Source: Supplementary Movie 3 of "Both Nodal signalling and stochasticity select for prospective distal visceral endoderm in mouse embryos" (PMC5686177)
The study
The authors ask how the cells that will form the distal visceral endoderm, a tissue that sets the anterior-posterior axis, are chosen in mouse embryos around implantation. Lefty1 is used as a marker of these prospective cells. Nodal is a secreted signalling protein. The authors use live reporters, mutants, mRNA injection and laser cell ablation.

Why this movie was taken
To follow reporters for both genes together in one living embryo. An embryo recovered at embryonic day 3.2 and carrying two BAC transgenes was cultured and filmed, with no drug or injection mentioned. Lefty1(mVenus) is green and reports Lefty1 expression; Nodal(Tomato) is magenta and reports Nodal expression. Layout: top left, bright-field with clock (hours:minutes); top right, green; bottom left, magenta; bottom right, both colours merged. Fluorescence is shown as a z-stack (sections 3 µm apart, 20× objective). Frames are 15 min apart, from 00:00 to 04:45. Coloured arrowheads are the authors' marks. No scale bar is visible in the first and last frames.

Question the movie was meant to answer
When and in which cells, if any, is each reporter seen, and how do the two relate in time and place?

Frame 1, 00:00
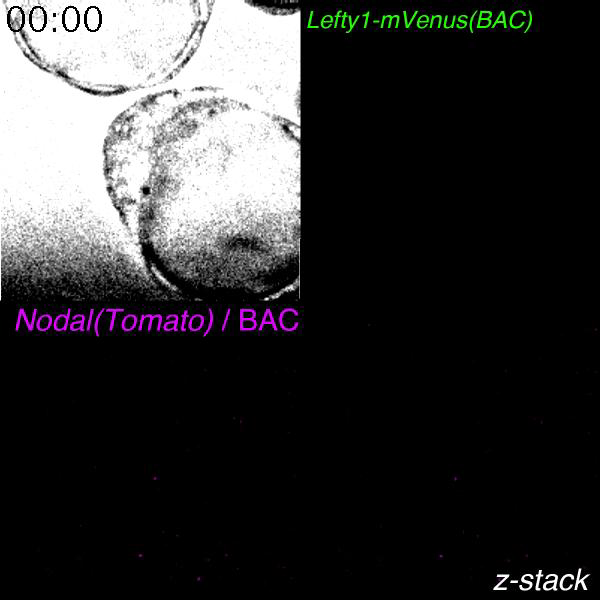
This embryo is a blastocyst. A thin epithelial trophectoderm, the future placental lineage, encloses a fluid-filled cavity and an inner cell mass, which will sort into epiblast and primitive endoderm. The primitive endoderm gives rise to visceral endoderm, including the distal cells that later help set the anterior-posterior axis. From other work, Nodal signals through activin-type receptors and Smad2/3 with FoxH1, switching on Lefty1 and boosting its own gene. Secreted Lefty1 then restrains Nodal, so a small early difference between cells could be amplified or limited. The two BAC reporters ask whether individual cells activate Nodal before, with or without Lefty1. They report expression of each gene, not Nodal signalling itself, and fluorophore maturation delays each signal, perhaps unequally.

At the start, the cavity is already expanded, with thicker, granular cellular material on one side that bulges beyond the rounded outline. This is probably the inner cell mass region, perhaps with cells herniating through the zona pellucida, but the harsh bright-field contrast leaves that uncertain. Neither reporter is detectable in any cell: the Lefty1 field is dark, and the Nodal field holds only isolated specks that look like noise. Expression is therefore absent or below detection, giving a baseline for judging which reporter appears first.

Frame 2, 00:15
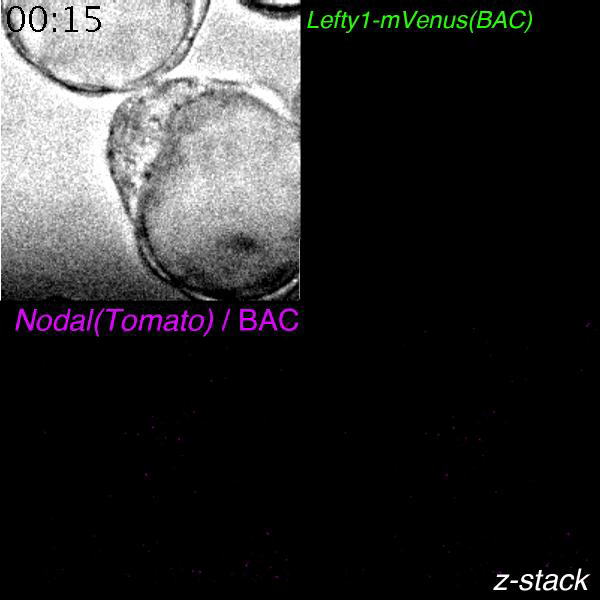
Neither gene has become detectably active in any cell after 15 minutes. The Lefty1 field is still dark, and the Nodal specks are scattered, lie in new places and never fill a cell-shaped area, so they still look like detector noise. This extends the baseline without ordering the two genes: cells could already be transcribing either one while too little reporter has been translated and matured to be seen.

The blastocyst keeps its expanded cavity, so the trophectoderm is probably still holding fluid through its tight junctions and ion pumping. With the bright-field contrast less harsh, the thick granular side resolves into a cap of cells against the cavity, which supports reading it as the inner cell mass region. The cap's outer edge runs smoothly into the outer envelope lower down, which slightly weakens the earlier suggestion of herniation through the zona. Its small change in outline could be cell movement, embryo drift or a focus shift.

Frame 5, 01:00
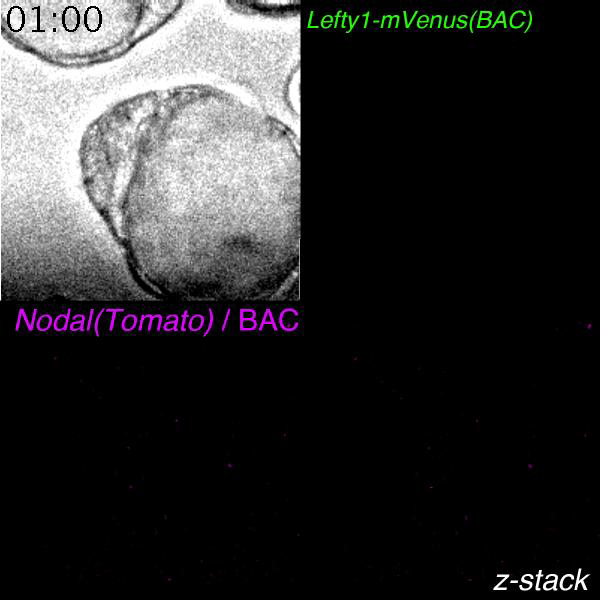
Neither Lefty1 nor Nodal has reached detectable expression in any cell by one hour. The Lefty1 field stays dark, and the Nodal specks still scatter without building up over the cell cap. This lengthens the shared baseline but doesn't order the two genes. Transcripts or immature reporter could already be present, since a fluorescent protein typically needs tens of minutes or more to be made and mature.

The embryo remains an expanded blastocyst, so its trophectoderm is still holding cavity fluid. The whole embryo, cap included, has shifted outward, and its neighbour has moved away. This could be rolling, drift or some swelling, but the crop hides too much of the cavity to measure growth.

The cap now shows a pale crescent along its cavity side, bounded by a thin layer that continues the cavity's curve. This could be a fluid-filled cleft, or a gap between overlapping layers brought into view by tilt or focus. A continuous boundary there keeps herniation possible, so the inner cell mass reading remains provisional.

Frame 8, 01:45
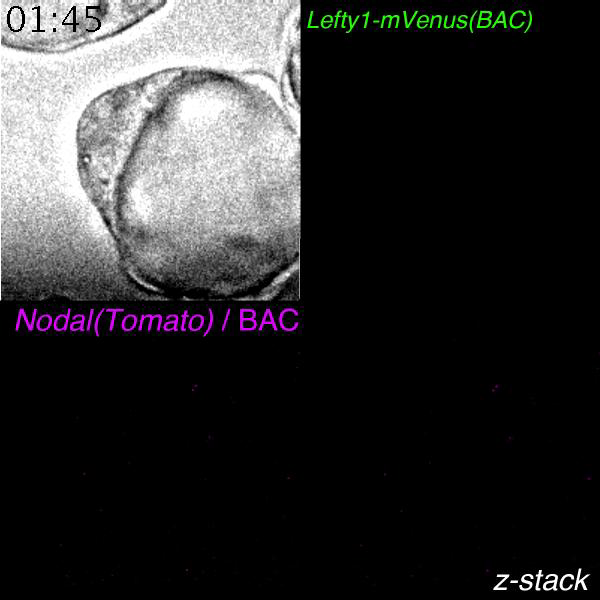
Neither Lefty1 nor Nodal has become detectably active by 01:45. No Lefty1 signal appears, and the Nodal specks change position between time points without marking any cell in the cap, so the order of the two genes remains open. If transcription has begun, its reporter product is still below detection.

The cap of probable inner cell mass now lies closely against the cavity boundary. The pale crescent seen at 01:00 narrowed over the next half hour, leaving only a thin light strip. Cells may have spread or settled along this face, or fluid may have left a small cleft, but a change of tilt or focus could do the same, so a stable fluid-filled cleft now looks less likely.

The embryo approached its neighbour by 01:30 and then separated again, favouring passive drift or rolling over the swelling suggested earlier. The trophectoderm still encloses a broad cavity, with no collapse that would indicate a failing epithelial seal.

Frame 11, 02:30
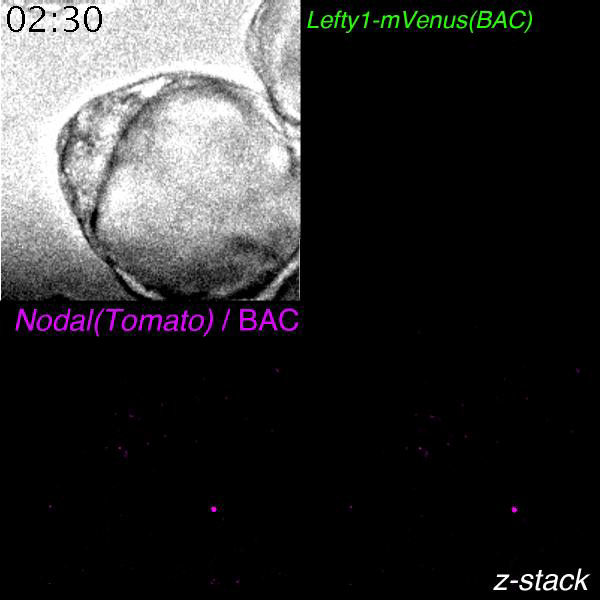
Nodal may be approaching detectable expression in the cell cap, while Lefty1 remains undetected throughout the embryo. From about 02:15, the faint Nodal specks gather loosely over the cap's cavity-facing side and the adjoining boundary, instead of scattering as before, and a similar group is there at 02:30. This could be the first Tomato protein in a few probable inner cell mass cells, but no signal fills a cell outline, so it is only a hint. The much stronger dot over the cavity appears at a single time point and is smaller than a cell, so it is more likely debris or a detector event than Nodal expression.

The cap now protrudes less abruptly, and one smooth outer contour runs over it and the cavity, which further weakens the herniation reading. A pale gap has opened at one shoulder of the cap, perhaps fluid or a tilted view between layers. The embryo has again shifted relative to its neighbour, so growth cannot be separated from drift or rolling.

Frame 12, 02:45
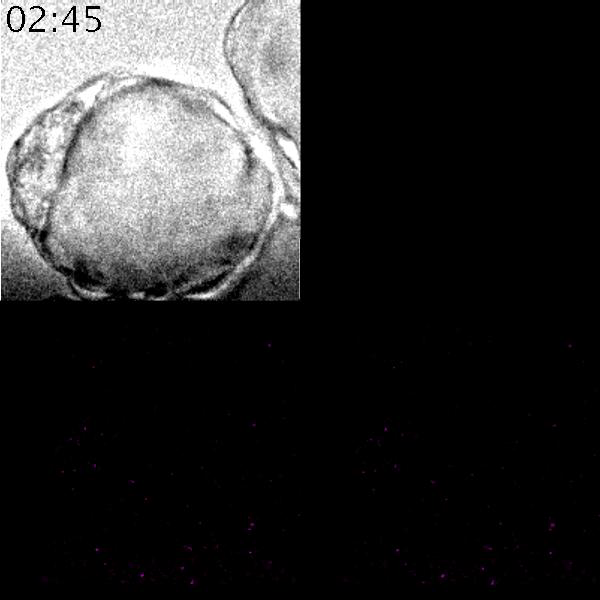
Neither gene has become clearly active by 02:45: Lefty1 remains undetected, and no Nodal signal fills a cell. The faint Nodal specks do, however, persist near the cap's cavity-facing boundary although the whole embryo has moved sideways, as weak Tomato in those cells would and fixed detector noise would not. About six lie near this site, as at 02:30, where an even spread of the field's specks would put about one. Equally strong specks now also lie along the lower cavity wall, away from the cap, so the background is uneven and this is still a suggestion of Nodal onset, but a slightly firmer one. The strong dot over the cavity has gone, consistent with passing debris or a detector event.

The shift brings nearly all of the cavity into view, with a thin, unbroken wall around it, so the trophectoderm is still holding fluid. Pale slits separate this wall from an outer layer in places, probably space beneath the zona pellucida. The gap at the cap's shoulder persists across the move, which favours a real space there over a momentary tilt. The cap remains closely applied to the cavity.

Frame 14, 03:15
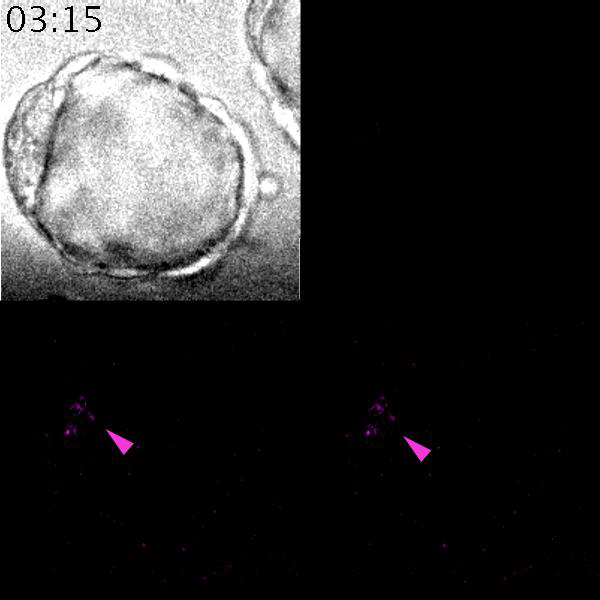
Nodal expression has now become detectable locally, at the cavity-facing side of the cell cap. Tomato specks gather loosely there by 03:00, then strengthen by 03:15 into a patch of two clumps that the authors mark. The specks seen from 02:15 moved with this site as the embryo drifted, so they were probably the first Tomato, although single specks cannot be followed. The signal is still too patchy to show whether one cell or several express Nodal.

The patch projects just on the cavity side of the cap's edge, so it may belong to inner cell mass surface cells above or below the bright-field plane; overlying trophectoderm cannot be excluded. Position does not give fate either: at this age most inner cell mass cells are unspecified, and epiblast progenitors arise before primitive endoderm ones (PMC5612930).

Lefty1 shows barely visible traces at 03:00 and 03:15. They are the only signal in its field and fall at the Nodal patch, so they may be its own onset. Nodal is thus the first clearly detected reporter, but slower mVenus detection could hide earlier or simultaneous Lefty1 transcription.

The cavity wall has also drawn away from the outer layer on the side opposite the cap, and the cavity looks slightly smaller. This suggests mild blastocyst contraction, known from other work, though rotation could contribute.

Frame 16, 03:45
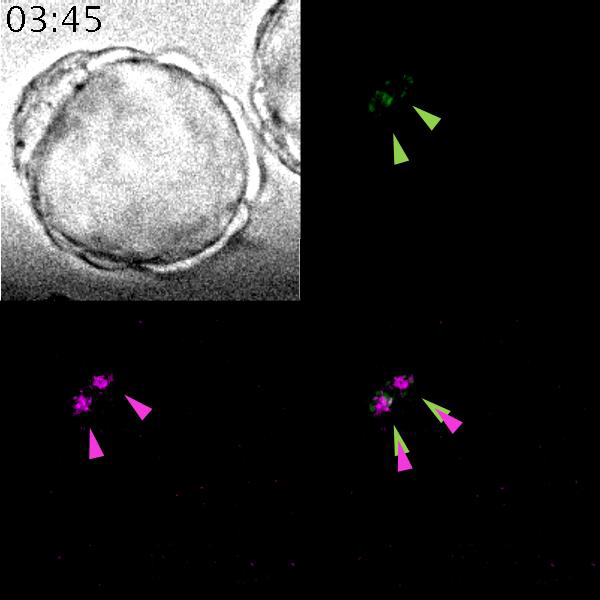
Two neighbouring sites at the cap's cavity-facing side, probably two cells, are now expressing both genes, with Nodal detected before Lefty1 at each. By 03:30 the Nodal patch has separated into two clumps, and both brighten and become more compact by 03:45, so Tomato is accumulating at fixed sites rather than flickering. Lefty1 follows within about 15–30 minutes: mVenus is faint at one clump at 03:30, then stronger there and weaker at the other by 03:45. The 03:15 traces may therefore have been its onset.

This order fits Nodal signalling inducing Lefty1, but transcription could begin together if mVenus is detected more slowly. Lefty1 overlaps only partly with Nodal, often fringing it, perhaps because the reporters occupy different parts of the same cell. Both sites lie along or just beyond the cap's cavity-facing edge. That would suit cells on the inner cell mass surface, but at this stage epiblast and primitive endoderm progenitors are still intermingled and unsorted (PMC5612930), so the pair could be either.

The embryo has rotated and its cavity is rounder, but its wall still stands away from the outer layer opposite the cap. The mild contraction seen by 03:15 has therefore not clearly reversed.

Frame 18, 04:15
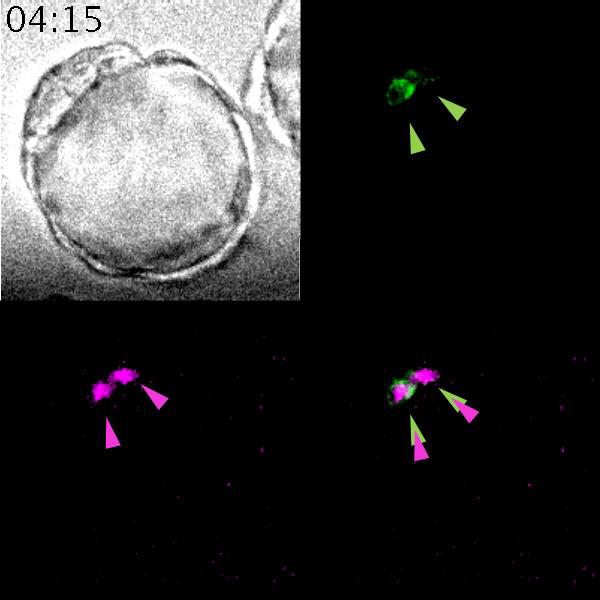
The two marked cells are still accumulating Nodal reporter, but their Lefty1 output is diverging. Tomato brightens and fills in at both sites from 03:45 to 04:15, reaching similar strength. Lefty1 mVenus, by contrast, rises strongly only in the cell farther from the cap's shoulder, where it forms a ring by 04:00 and a bright one by 04:15. Its partner dims almost to background at 04:00 and regains only faint traces, some of which may belong to the brighter cell.

The ring partly encloses the Tomato core, which supports both genes being active in one cell with mVenus probably outside the nucleus. Similar Nodal reporter with unequal Lefty1 suggests that a cell's own Nodal expression does not alone set Lefty1 level. Received signal, chromatin state or transcriptional timing could differ, as could depth in the tissue.

No third cell has become detectable. The sites now nearly touch along the cap's cavity-facing edge, but the embryo has shifted again, so this may be rotation rather than migration.

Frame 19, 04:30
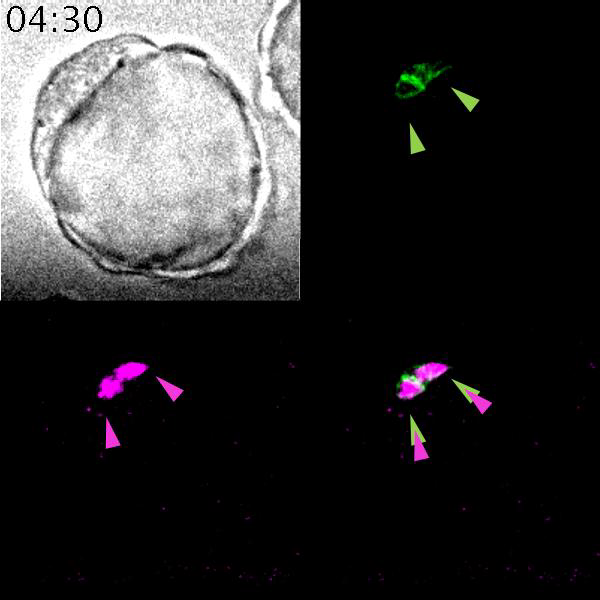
The second marked cell is now clearly producing Lefty1 reporter as well, so the pair is converging again. mVenus extends from the ringed cell as fine strands along and around its partner, tapering toward the cap's shoulder where only traces lay at 04:15. Signal on the partner's side roughly triples, while the ringed cell's rises only slightly. The partner therefore probably lagged or was poorly captured at 04:00–04:15, weakening the case for a lasting difference in Lefty1 output.

Tomato keeps accumulating in both cells at about the pace of the previous half hour, filling two elongated bodies that now touch, so Nodal reporter production looks sustained rather than a burst. About a third of its area is at the display maximum, so the cells' Nodal levels can no longer be compared closely. mVenus outlines these Tomato-filled bodies and is strong near their contact, suggesting the Lefty1 reporter lies at or near the cell periphery.

Adjacent cells switching on together could be sisters or share a local Nodal signal, but no division was seen. All other cells remain undetectable for both reporters, so activation is still restricted to this pair.

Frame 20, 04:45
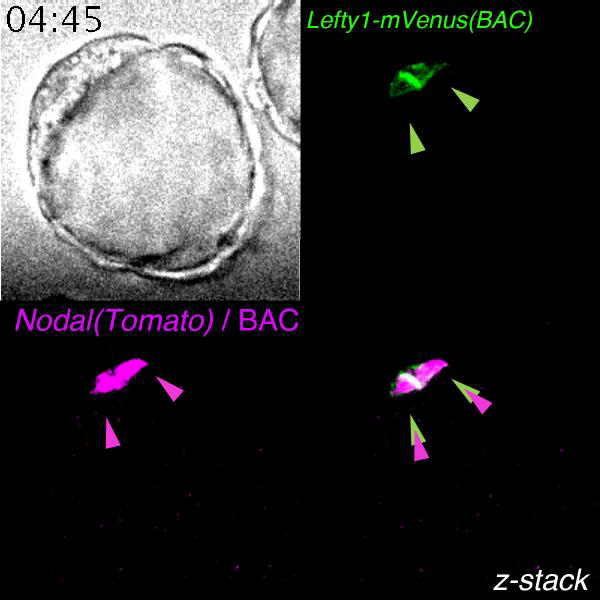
The two marked cells now express both genes strongly and appear closely joined. Tomato forms one elongated patch along the cap's cavity-facing edge, with only a notch between the cells, though near-saturated signal could hide a gap. Lefty1 mVenus outlines the pair and concentrates in a bright bar across their contact, where it was already strong at 04:30. Two membranes pressed together would double a membrane-associated reporter there, so the bar supports a peripheral mVenus location and needn't mean more Lefty1 transcription. In another BAC mouse line 'mVenus' means membrane-targeted Venus (PMC4256518), so the outline may be a property of the reporter. The close contact also makes sister cells plausible, without proving it.

No third cell has switched on either reporter. In this embryo, Nodal is clearly detected by 03:15 and Lefty1 15–30 minutes later in the same two cells. That fits Nodal inducing Lefty1, but detection delays and the lack of any perturbation here leave causality untested.

The blastocyst stays expanded. A paler band inside the cap may be fluid or a focus change. The pair's fate cannot be read from position: they may be epiblast progenitors, which form first at this age (PMC5612930), or primitive endoderm progenitors.

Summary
In a blastocyst, trophectoderm encloses a fluid-filled cavity and an inner cell mass, which will form epiblast and primitive endoderm. From other work, Nodal signalling induces Lefty1 and Nodal itself, and secreted Lefty1 restrains Nodal, so the circuit can amplify or limit differences between cells.

Here the embryo stayed expanded, apart from a mild contraction by 03:15 that left the cavity wall partly separated from the outer layer. Neither gene's reporter clearly marked a cell through 02:45, but faint Nodal specks were already enriched from 02:15 at the site that later lit up. Nodal reporter gathered at the cap's cavity-facing edge from 03:00 and formed a distinct patch by 03:15, resolving into two sites by 03:30. Lefty1 reporter was faint at one site by 03:30 and present at both by 03:45. It then looked unequal, ringing mainly one cell at 04:15, but outlined both cells from 04:30, while Nodal reporter rose steadily in both. By 04:45 the adjoining cells contained strong Nodal reporter, with Lefty1 reporter concentrated across their apparent contact. No other cell became detectable. Their lineage is unknown: most inner cell mass cells are still unspecified at about E3.25, and epiblast progenitors form before primitive endoderm progenitors (PMC5612930).

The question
The movie answers this partly. Place is clear within this projection: both reporters appear in the same two neighbouring cells, probably at the inner cell mass surface, and in no others (03:45–04:45). Detection order is fairly clear: Nodal is distinct by 03:15, perhaps starting near 02:15, whereas Lefty1 is faint at 03:30 and stronger by 03:45, about 15–30 minutes after the distinct Nodal patch. Barely visible Lefty1 traces at that patch at 03:00–03:15 could shorten the gap. Transcriptional order remains unknown because Tomato and mVenus may differ in maturation, stability and brightness. The sequence fits Nodal inducing Lefty1, but one unperturbed embryo cannot test causality, and the later fate of these cells was not followed. The study's companion movies, one embryo each, lend support: a Nodal–Foxh1 signalling reporter is marked about 45 minutes before Lefty1 in the same cell, and no sustained Lefty1 reporter appears in 23 hours with the receptor inhibitor SB431542.

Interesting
1. Only two adjacent cells activate both genes, nearly together. They could be sisters inheriting a shared state, or neighbours exchanging a local signal. The pairing is clear, its cause unknown. Tracking nuclei from earlier stages would test kinship; mosaic receptor loss or ablating one cell before onset would test signalling.

2. Lefty1 reporter rings a cell at 04:15 and forms a bright bar across the apparent contact at 04:45. It may be membrane-targeted, as 'mVenus' is in another BAC line (PMC4256518), with two membranes adding together, or enriched at the junction. Peripheral location is likely, enrichment uncertain. A membrane stain with high-resolution sectioning would test this; the reporter says nothing about where secreted Lefty1 protein goes, which antibody staining could show.

3. The pair changes from compact clumps at 04:15 to a continuous, elongated patch at 04:45. The cells may be spreading along the cavity surface, but reporter filling, saturation or rotation could look the same, so confidence is low. Membrane imaging with NANOG, GATA6 and SOX17 would show both their shape and whether they are epiblast or primitive endoderm progenitors.

